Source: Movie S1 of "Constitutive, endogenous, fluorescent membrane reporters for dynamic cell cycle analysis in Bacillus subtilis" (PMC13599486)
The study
The authors look for a genetically encoded fluorescent membrane label that could replace added dyes in long time-lapse imaging, and use it to follow growth and division of single cells in microfluidic channels.

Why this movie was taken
To view the membrane label and the division protein FtsZ together in living cells growing under steady medium supply. Green is msfGFP fused to PtsG, a glucose-transport membrane protein, used as the membrane label. Red is mCherry-FtsZ; FtsZ forms a ring at the future division site. The cytoplasm has no separate label. The strain is probably DB2118 (also ΔepsH, with mCherry-FtsZ expressed from the ftsA promoter at the yuxG site), but the caption does not name it. The frames show four horizontal rows of cells in one view, apparently four parallel channels. The methods give 30 °C and one image every 2 min; no clock is printed, so the interval for this file is unconfirmed. Scale bar 5 µm.

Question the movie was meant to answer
How are the membrane and FtsZ signals distributed in growing cells, and how does each change over time at division sites?

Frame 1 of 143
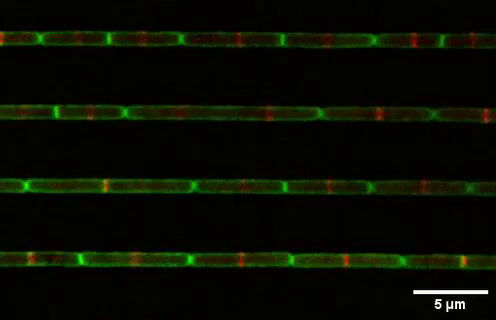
These Bacillus subtilis cells grow by elongating their side walls and divide by building a cross-wall at mid-cell. FtsZ, a tubulin-like GTPase, polymerises beneath the membrane into a ring; in other work, treadmilling condenses its filaments into the ring and guides the start of septal wall synthesis (PMC8079713), after which the synthases move by their own synthesis and not with FtsZ (PMC10994842). PtsG, a glucose transporter, sits throughout the membrane and should reveal each septum as it forms, so the movie can test the order in which ring and membrane appear and how long each stays.

The population is unsynchronised, with cells joined end to end at different division stages. PtsG outlines the side membranes and is strongest at cell boundaries, probably because two membranes lie back to back there, seen edge-on. Some boundaries are flat, like fresh septa; others are pinched where the new poles have begun to round. Most cells carry an FtsZ band near mid-cell, from faint to sharp, over a dim interior signal that is probably unassembled FtsZ. Most bands lack added PtsG signal, suggesting rings that precede septum growth, but a few overlap with PtsG, as in the roughly 11 µm cell of the third row, where ingrowth has probably begun. One roughly 13 µm cell in the second row has bands near its quarter positions and no visible central septum, so it may have missed a division.

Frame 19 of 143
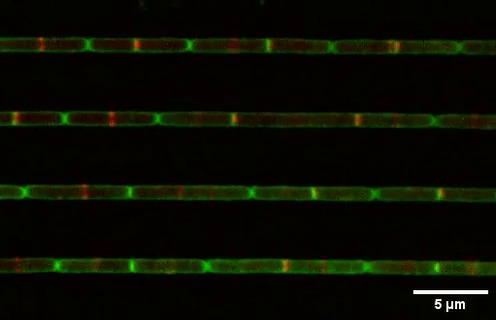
Division sites are passing from FtsZ ring to septum to paired poles, and the order is now visible in single cells. In the third-row cell already showing overlap, PtsG strengthens across the FtsZ band over about six frames. FtsZ is mostly gone by frame 12, leaving a PtsG-only septum, while faint FtsZ bands form near the middle of both daughters. FtsZ released from the old ring probably helps build the new ones.

A top-row cell holds its ring through most of the interval before strong PtsG signal joins it, so ring assembly well precedes visible septum growth. Septa that began flat are now pinched, as the shared wall is split and new poles round. Growth continues throughout: whole rows lengthen about 40%, a doubling in roughly 36 frames, or 72 min if frames are 2 min apart.

The long second-row cell now has PtsG at both off-centre rings and still no central septum, supporting a missed division; it appears to be dividing into three.

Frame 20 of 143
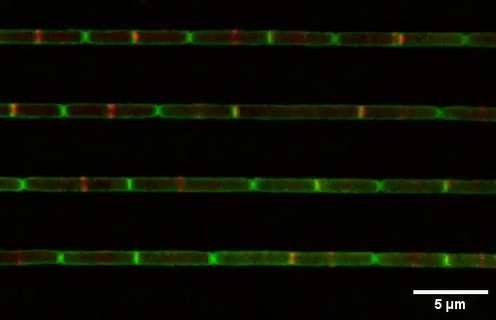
Little changes in one frame, but the cells keep elongating: the long second-row cell gains almost 2%, close to the growth rate estimated earlier. At its left division site FtsZ is weaker relative to PtsG than in the previous frame, while the right site keeps a stronger FtsZ band. The left septum is therefore probably nearer completion, though one frame cannot rule out flicker. In the top row, the diffuse FtsZ signal in the third cell looks tighter, perhaps as scattered filaments condense into a ring.

In the fourth row, an 11 µm cell still has FtsZ overlapping PtsG at mid-cell, yet a second, fainter FtsZ band persists near the middle of one future daughter. This refines my earlier recycling idea: a new ring can start before the old one is gone, so it probably draws on the unassembled pool as well as any FtsZ released later.

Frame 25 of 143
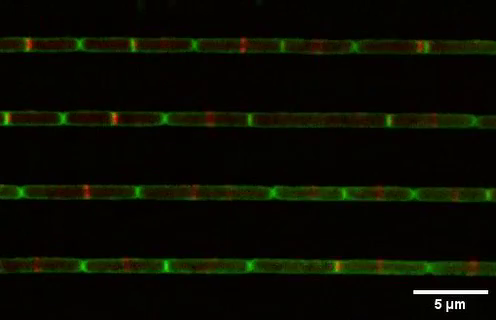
The long second-row cell is completing both of its divisions, and the left septum finishes first, as suspected. FtsZ largely leaves that site by about frame 22, whereas the right site keeps FtsZ a few frames longer and is mostly PtsG by now. New FtsZ bands have appeared near the middle of both outer daughters, but the central one, about 9.4 µm and the longest, still has no clear ring. Length alone therefore does not set ring timing; unsegregated chromosomes could be blocking assembly there, though DNA is not labelled.

In the top row, the second cell's ring gives way to a PtsG septum. Further along, two FtsZ bands sit roughly 0.4 µm apart, and only the right one gains PtsG while losing FtsZ. The left probably holds a duplicate ring not yet building wall.

That cell's right-hand neighbour has gone by frame 22. The exposed pole carries weaker PtsG than joined boundaries, supporting the two-membrane explanation.

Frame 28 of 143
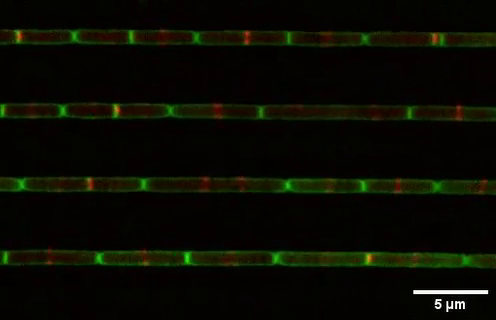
The long central daughter in the second row is now assembling rings at two sites, and the missed middle site still has none. Faint FtsZ bands appear near its quarter positions, the right one first, as the cell grows to about 10 µm. It therefore seems to be repeating its parent's pattern and may again split into three. I suggested chromosomes might be blocking ring assembly generally; any such block now looks local, probably leaving gaps between nucleoids at the quarters.

In its right-hand sister, the diffuse FtsZ condenses into a sharp ring without added PtsG. Further left in that row, PtsG has been building at the strong mid-cell ring since about frame 20 and overtakes FtsZ near frame 27, so ingrowth is well under way, while the leftmost septum loses its FtsZ.

A roughly 9.6 µm third-row cell strengthens two bands about 2.4 µm apart. In the top row, the suspected duplicate ring persists beside its FtsZ-free septum. If it constricts, it could cut off a minicell.

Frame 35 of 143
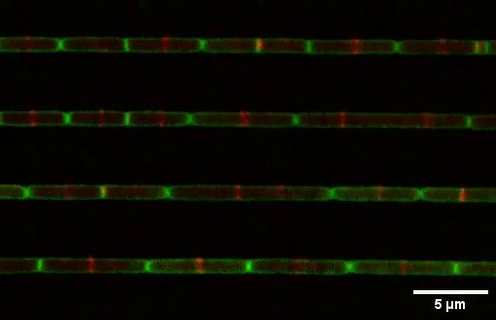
The duplicate ring in the top row is now building its own septum: PtsG rises there while FtsZ fades, beside the finished cross-wall. Cells were earlier seen to hold rings for many frames without ingrowth, so this one was probably delayed, not inactive. If it closes, it will cut off a compartment about 0.5 µm long, probably a minicell without a chromosome.

The long central cell in the second row sharpens both quarter-position rings as it reaches about 11.5 µm, strengthening the case for another split into three. Further left, the septum loses most of its FtsZ by frame 34, and rings appear in the middle of both roughly 4 µm daughters.

In the third row, the paired rings move from 2.4 to 2.9 µm apart, matching cell elongation, so side-wall growth between them probably carries them apart. The ring nearer mid-cell stays sharper. Nearby, a flat septum becomes pinched as poles round.

Measured cells grow 15–17%, a doubling in about 33 frames, or roughly 66 min if frames are 2 min apart, slightly faster than in the opening interval.

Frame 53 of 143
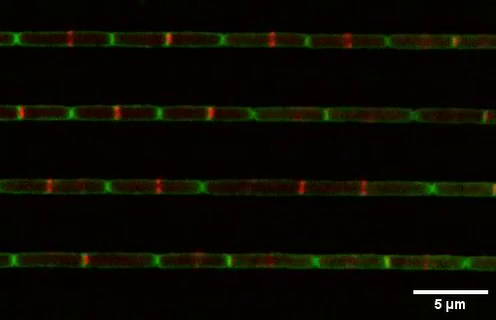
Division in these cells has two phases of roughly similar length: the ring waits, then the septum is built across it. Two second-row sisters, whose faint rings appeared near frame 33, hold FtsZ at mid-cell without clear added PtsG until about frame 48, as they grow from about 4 to 5.4 µm; PtsG is now about half as strong as in a finished septum, beside still-strong FtsZ. At a fourth-row site PtsG starts to rise near frame 42, outweighs FtsZ by about 47, and FtsZ is almost gone now, about 11 frames in all. The ring therefore marks the site early, and something later, probably arrival of the septal wall-synthesis enzymes, sets when it constricts. At that fourth-row site, both daughters again start faint rings while some FtsZ remains.

The third-row cell reaches about 15 µm undivided. Its weaker ring has caught up with its partner, and they have moved from 2.8 to 4.1 µm apart, in proportion to cell growth, still without added PtsG.

The long second-row cell now builds a septum at its left ring. Its right ring and the suspected minicell have left the view, so neither outcome can be confirmed. Side-membrane PtsG has fallen to about 50–75% of its starting level in all rows while diffuse FtsZ has not, so membrane brightness cannot be read as constant.

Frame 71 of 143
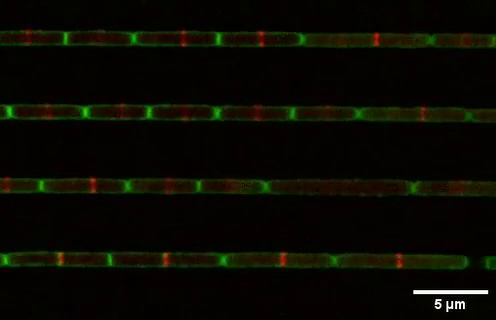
The 15 µm third-row cell finally divides, and it makes three unequal daughters. PtsG joins both waiting rings around frames 54–55, and FtsZ has largely left the left site by frame 62 and the right by 65. Rings formed far apart in time can therefore start constriction almost together, so a shared cell-wide signal may trigger it. The middle daughter now carries a faint central FtsZ band, but its longer left sister reaches about 10 µm with only diffuse FtsZ, as in the earlier second-row division. A blocked site, perhaps over unsegregated DNA, could explain this.

Three neighbouring second-row cells replace rings with PtsG septa, FtsZ leaving all three by frames 61–63, then their daughters start faint mid-cell bands. Such closely matched timing suggests shared ancestry. In the fourth row, early bands sharpen into rings; the leftmost has gained most PtsG and its neighbour is beginning to.

Chains also separate at joined poles. The second row breaks at an old joint at frame 54, and the cell carrying the half-built septum leaves the view, exposing the next cell's pole. In the fourth row a gap now separates two poles, each with its own membrane.

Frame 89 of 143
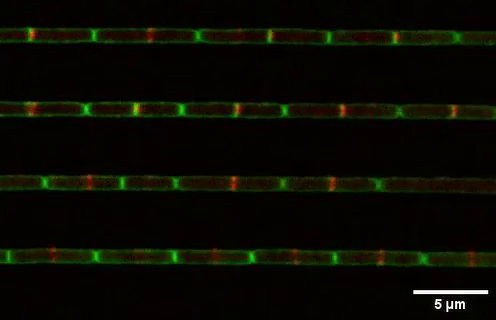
The second-row cells have run through another round of ring, wait and septum almost in step, so their shared timing survives into a new generation. Five neighbours turn faint mid-cell FtsZ bands into sharp rings; PtsG joins the second one from about frame 78 and the other four between about 82 and 85. One cell grows from 4.3 to 6.4 µm, a doubling of about 31 frames, or roughly 62 min at 2 min per frame.

In the fourth row, three rings become PtsG septa in sequence from left to right, losing most FtsZ by frame 83; a fourth leaves the view still carrying FtsZ. Of the leftmost pair of daughters, both about 5.2 µm, only one has a clear ring, so sisters of equal length can differ in assembly.

A third-row ring placed off-centre yields unequal daughters: the 5.2 µm one forms a ring, while the 3.6 µm one has none. Their long neighbour exceeds 12 µm by frame 80 before extending out of view, and its visible part still lacks a ring, consistent with a local block.

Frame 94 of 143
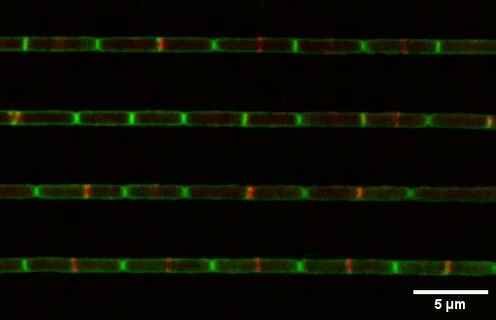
The second- and top-row cells are finishing their septa and starting the next rings. FtsZ leaves the second-row septa from left to right, first in the second cell by frame 91, then the third by frame 94, with traces in the fourth. The leftmost site lags: its FtsZ is broad and uneven and mixed with PtsG, so the ring may be tilted or spiral, slowing closure. In the top row three septa lose FtsZ by about frame 93, their daughters show faint mid-cell bands, and a ring that waited now gains PtsG.

Two late cells catch up. The fourth-row sister without a clear ring condenses its diffuse FtsZ at mid-cell as it reaches 6.0 µm, and the short third-row daughter starts a faint band at only 4.0 µm. Both were delayed rather than blocked, and the different lengths again suggest that size alone does not set ring timing; chromosome separation could contribute. The third-row rings remain FtsZ-rich, but PtsG is beginning to rise at all three, so their wait is ending. Growth is steady, doubling in about 30 frames.

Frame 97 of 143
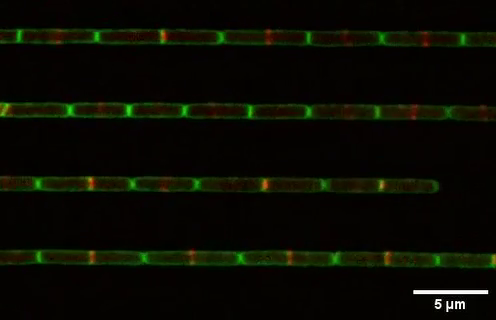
The third-row chain breaks at an old pinched joint while the cells beside it are closing their rings. A gap shows at that joint by frame 95, and the long ringless neighbour has left the view by frame 96, so its fate cannot be followed. Wall-cutting autolysins probably weakened the joint, with growth or flow pulling it apart. The freed pole is smoothly rounded, with less PtsG than intact septa, as expected of a single membrane.

PtsG keeps rising at all three third-row rings and now outweighs FtsZ in the cell nearest the break. In the fourth row PtsG is furthest ahead at the rightmost ring and only beginning at the others. The late sister's band sharpens at about 6.5 µm but still lags.

In the second row, the leftmost site resolves into oblique PtsG lines with residual FtsZ, strengthening the case for a tilted or spiral septum. Its neighbours lose their last septal FtsZ, and one roughly 4 µm daughter starts a faint mid-cell band.

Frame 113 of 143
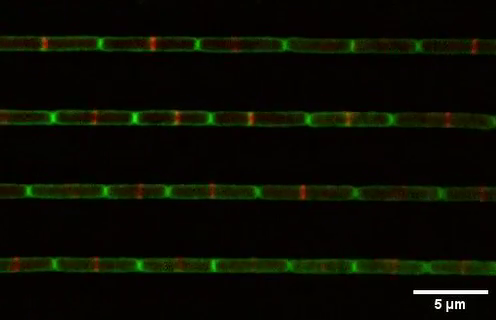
The waiting rings become septa and the next generation of rings assembles, with total growth still doubling in about 31 frames. In the fourth row, the late sister gains PtsG and loses most FtsZ about five frames after its left neighbour, yet both finish near 8.5 µm. A delayed ring therefore need not make a much longer cell; probably growth-linked steps after assembly set when constriction ends.

Third-row septa lose FtsZ first in the two right-hand cells, by frame 102, and in the left one by about frame 108. Two of these divisions were unequal: in one pair the longer daughter has the sharper ring, in the other the shorter, so ring timing again does not follow length alone.

Five second-row neighbours sharpen rings nearly together, and PtsG is joining three by now. The third cell's ring was off-centre from the start and stays so, predicting unequal daughters. The tilted septum left the view, so its closure remains unknown.

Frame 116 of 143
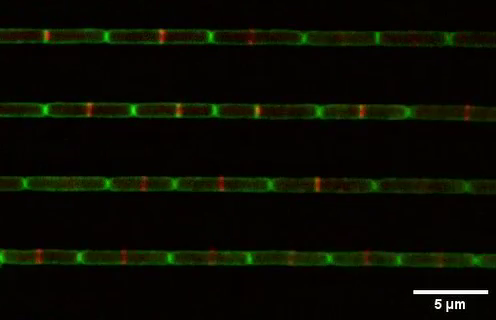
Ring constriction is starting at more sites, while younger cells are still gathering FtsZ. PtsG now joins four of the five visible second-row rings and is furthest ahead in the third cell, where FtsZ is turning over to PtsG; the rightmost ring still waits. That third ring stays at 41% of cell length as the cell grows to about 7.0 µm, so side-wall growth appears balanced on both sides and the septum should leave daughters near 2.9 and 4.1 µm.

In the top row, PtsG strengthens at the left ring and begins to join the next. In the third row it newly joins the ring of a 6.9 µm cell, while the 6.2 µm neighbour to its right still has only diffuse FtsZ.

FtsZ bands tighten along the fourth row without clear added PtsG. The shortest complete cell, about 4.7 µm, has a clearer band than its 5.1–5.3 µm neighbours, again separating ring timing from length. Cells lengthen 5–8% in three frames, so growth remains steady.

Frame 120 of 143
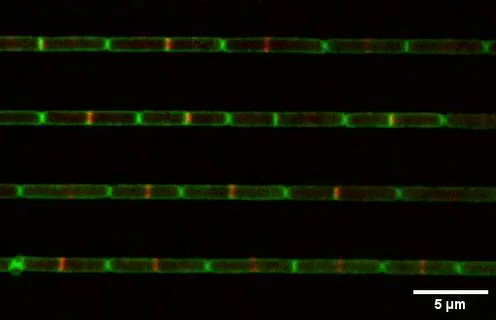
The second-row division at the off-centre ring goes through as predicted: FtsZ leaves the third cell by about frame 119. The PtsG septum lies at 41% of cell length, making compartments of about 3.2 and 4.6 µm, both with only diffuse FtsZ so far. The septum therefore keeps the position set by the ring, so unequal division here reflects ring placement. The fourth cell overtakes the second, with PtsG now dominating FtsZ at its site, so even these near-synchronous cells vary in constriction timing.

In the top row the left septum loses most of its FtsZ, PtsG strengthens at the next ring, and the third ring sharpens while still waiting. A ringless third-row cell starts a faint band at about 56% of its length, which may lead to another unequal pair.

Fourth-row rings tighten, and the leftmost is only beginning to gain PtsG. Beside that cell, PtsG-rich membrane bulges past the outline of an old joint, perhaps shed membrane or remains of a damaged cell. Cells lengthen about 9–12%.

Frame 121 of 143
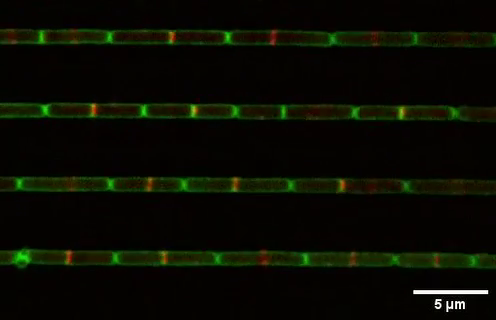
Little changes in one frame. Septa continue to close, and growth of about 2% fits the roughly 31-frame doubling. In the second row, PtsG outweighs FtsZ most clearly in the fourth cell, followed by the second, while the leftmost ring remains FtsZ-rich with PtsG mainly at its edges. Such edge enrichment is expected when ingrowth starts at the side wall. A similar edge signal is clearer in the second fourth-row cell, suggesting that constriction is beginning there too. The slight sideways offset of FtsZ from PtsG recurs at many rings, so it is probably channel misalignment and not ring movement.

In the top row, the compartment right of the newest septum shows a faint mid-cell FtsZ band, probably the next ring starting soon after its parent's division. The third-row off-centre band stays faint at about 56%, so its commitment is unproven.

The fourth-row membrane bulge now looks more like a hollow loop, favouring a bleb or vesicle over solid debris.

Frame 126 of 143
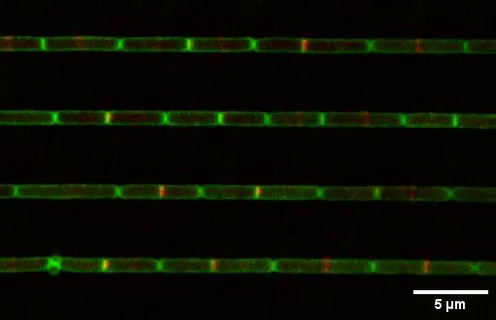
Ring-to-septum turnover is sweeping through the rows in the expected order, and cells lengthen about 12%, matching the roughly 31-frame doubling. In the second row, the fourth cell loses its FtsZ by about frame 123, the second retains only traces, and the leftmost is now gaining PtsG strongly. The earlier off-centre division has left daughters of about 3.7 and 5.4 µm; the longer has the clearer FtsZ band, but the shorter is starting one too.

The third-row cell dividing at about 45% of its length is nearly finished. Its longer compartment already had faint mid-cell FtsZ and keeps it as the old ring fades, again supporting overlap between ring cycles. The band just off-centre in the ringless neighbour wavers and is barely detectable now, though that cell reaches 6.9 µm; early FtsZ filaments probably gather there without stabilising.

In the fourth row, the leftmost ring gains PtsG fastest, overtaking the second, so my earlier edge-signal reading was a poor predictor of order. The membrane bleb stays attached to its joint.

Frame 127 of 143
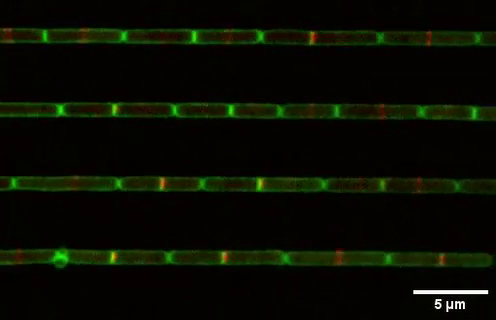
The fourth-row chain breaks at its rightmost old joint, freeing a smoothly rounded pole as the neighbouring cell leaves the view. The exposed pole has much weaker PtsG than the joint had one frame earlier, again fitting one membrane replacing two. So fast a loss suggests that autolysins had already weakened the joint before growth or flow pulled it apart, though neither can be seen directly. The end cell still holds its FtsZ ring, so chain separation and the next division run independently.

In the second row, the leftmost septum shifts further from FtsZ to PtsG, as does the off-centre third-row site near 45%; both are probably close to losing their rings.

The long ringless third-row cell again shows a faint FtsZ band, now at about 59% of its roughly 7.0 µm length. Assembly there is probably intermittent, and its commitment remains unproven. Cells lengthen about 2–3%, so growth is steady.

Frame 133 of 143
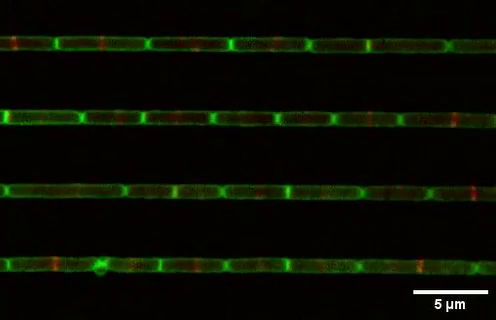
These cells are closing a batch of septa and returning to ring assembly. In the fourth row, FtsZ leaves the leftmost septum by about frame 129 and its right neighbour by 132–134, and faint mid-cell bands then appear in the leftmost pair of daughters. The third- and top-row sites that were still FtsZ-rich turn over to PtsG within about six frames, the steep end of a build-up that began some frames earlier. Side-membrane PtsG is now back near or above its starting level in most rows.

Off-centre septa keep producing unequal cells. The top-row division leaves about 4.0 and 5.3 µm. In the earlier unequal pairs of the second and third rows, the longer daughter has the sharper ring. That favours some influence of length, or of a more advanced chromosome cycle, though earlier pairs did not all follow it.

The ringless third-row cell reaches 8.0 µm with only a weak, wavering FtsZ band, while a fourth-row cell of similar length holds a stable ring without clear PtsG enrichment. One is therefore delayed before ring assembly, the other before constriction. Cells lengthen 13–17%, so growth stays steady.

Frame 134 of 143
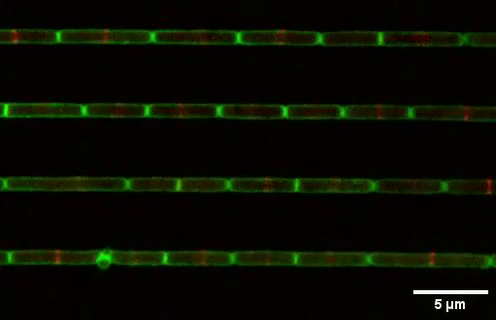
The latest septa are losing their last FtsZ, while most waiting rings hold and the cells keep elongating, by about 3% in one frame. In the top row, the septum between the roughly 4.1 and 5.6 µm daughters still mixed FtsZ with PtsG one frame ago and is now almost purely PtsG. A faint FtsZ band is now visible near the middle of its longer daughter, again consistent with FtsZ moving quickly into the next cycle. The third-row septum between two roughly 3.4 µm daughters also loses its residual FtsZ, but neither daughter has a clear ring.

The 8.3 µm third-row cell keeps its weak band at about 60% of its length. That constant place suggests a marked site where filaments fail to accumulate, rather than random flicker. The similar fourth-row cell still holds a sharp central ring without clear PtsG enrichment, so its delay before constriction continues.

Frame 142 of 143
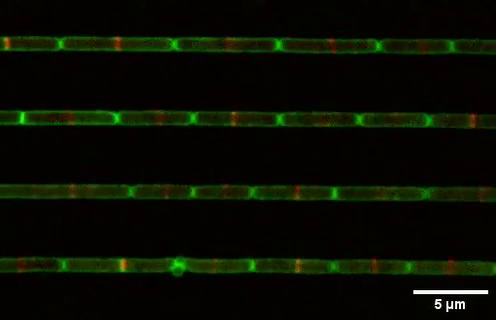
Most cells have moved from gathering FtsZ to holding rings, and the furthest-advanced rings are beginning to build septa. PtsG joins most clearly at the mid-cell ring left of the bleb in the fourth row, where the cell has grown from 6.3 to 7.6 µm, and at the leftmost top-row ring. It is only starting at the first fourth-row ring beyond the bleb with a strong band and at the central ring of a 5.9 µm second-row cell, whose band was faint eight frames ago.

The 8.3 µm third-row cell now strengthens its off-centre band, which stays visible from about frame 138 and moves with cell growth. I suggested that filaments failed to accumulate there, but assembly now looks slow instead. One end of the cell has left the view, so its division remains unproven.

The two short third-row sisters start faint bands only as they reach about 4.0 µm, while the leftmost complete second-row cell has none at 5.2 µm and gains one near 6.4 µm, so ring timing still does not follow length alone. The long fourth-row cell with the waiting ring leaves the view with at most a slight PtsG gain, so its outcome is not visible. Cells lengthen about 20%, as a doubling near 30 frames predicts.

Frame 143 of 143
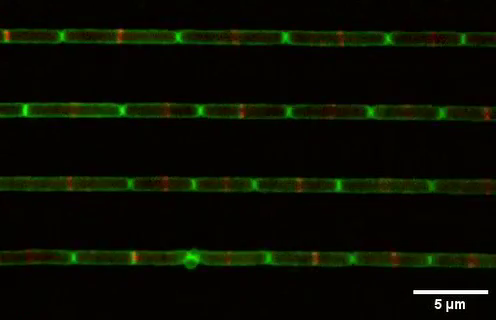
Little changes in this last frame: the cells lengthen about 2–4%, as steady growth predicts. At the fourth-row ring left of the bleb PtsG has just drawn level with FtsZ, and at the leftmost top-row ring it is still rising, so septum building is advancing at both. The second-row ring is still mostly FtsZ, so constriction there is unconfirmed. The short third-row sisters, now about 4.1 and 4.3 µm, hold clearer bands across mid-cell, while their neighbour of about 6.3 µm still has only diffuse FtsZ. Ring timing again does not follow length alone. The bleb stays attached as a hollow loop.

Across the movie, PtsG lines the membrane throughout and concentrates where septa form. FtsZ marks the site first, typically waits 10–15 frames, then leaves as PtsG builds up over about another 12. The wait probably reflects control of septal wall synthesis. The slow off-centre third-row ring and the youngest bands have unresolved fates.

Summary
These *B. subtilis* chains elongate throughout, and growth quickens modestly: rows double in about 36 frames at first and about 29 at the end (roughly 72 to 58 min if frames are 2 min apart; the movie would then last about 4.7 h). Cells repeatedly assemble an FtsZ ring, wait, build a septum and later separate. Rings start as faint or diffuse FtsZ, usually near mid-cell. At 48 sites followed to completion, a clear band typically stood 10–15 frames before PtsG rose, and FtsZ was largely gone about 12 frames after that (mostly 11–16); the steep exchange took about 8. Wait and build are therefore similar in length. The same order appears at three sites in the zoomed companion movie. Daughters often started new rings as the old one faded. Ring position set septum position: a second-row ring at 41% of cell length gave unequal daughters by frame 120. Flat septa became pinched joints, and chains broke there in every row (frames 22, 54, 71, 95 and 127), freeing rounded poles. Wall hydrolases probably weaken these joints. Neighbouring cells sometimes cycled nearly in step, but ring timing did not follow length alone.

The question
PtsG lines the side membranes throughout and is strongest at septa and joined poles. FtsZ forms a mid-cell band over a dim, probably unassembled, pool. The movie answers clearly for order: FtsZ arrives first without added PtsG (frames 1, 35), the two overlap as ingrowth begins (frames 97, 126), then PtsG remains after FtsZ has gone (frames 14, 120, 134). It answers partly for mechanism. Brighter PtsG probably reflects two adjacent membranes, since free poles are about 20–35% dimmer than the joints they came from, not specific recruitment. Side-membrane PtsG also fell to roughly 40–75% of its starting level by mid-movie and then recovered in all rows, while diffuse FtsZ stayed nearly level, so PtsG is safer for outlining cells than for measuring membrane amount; expression, focus or illumination could explain the change. Septum closure is not resolved, the time interval is unconfirmed, and several late rings remain unfinished.

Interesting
1. Two long cells used off-centre rings: the third-row cell clearly divided into three (frames 28–71), and the second-row cell did the same earlier (frames 1–25). Unsegregated DNA may have blocked the middle. The pattern is clear, the cause a guess; a nucleoid label would test it. Deleting *noc* alone may not, since in other work Noc neither chose division sites nor stopped new rings over chromosomes (PMC7858058).

2. In that third-row cell, rings that had waited about 40 and 30 frames began gaining PtsG within one or two frames of each other near frame 55. A cell-wide trigger, perhaps availability of septal wall-synthesis proteins, could explain this; in other work these enzymes arrive just before constriction (PMC8079713). I am fairly sure of the timing but have one clear case; imaging Pbp2B with FtsZ, or varying its level, would test it.

3. A duplicate top-row ring about 0.4 µm from another gained PtsG later (frames 25–35), perhaps making a minicell. I am fairly sure of the second septum start, but the outcome left view. Min proteins normally disassemble leftover rings (PMC7078482), so incomplete Min action or the extra FtsZ copy could contribute; compare minicell frequency in strains without mCherry-FtsZ, and with Min proteins altered, using a DNA label.

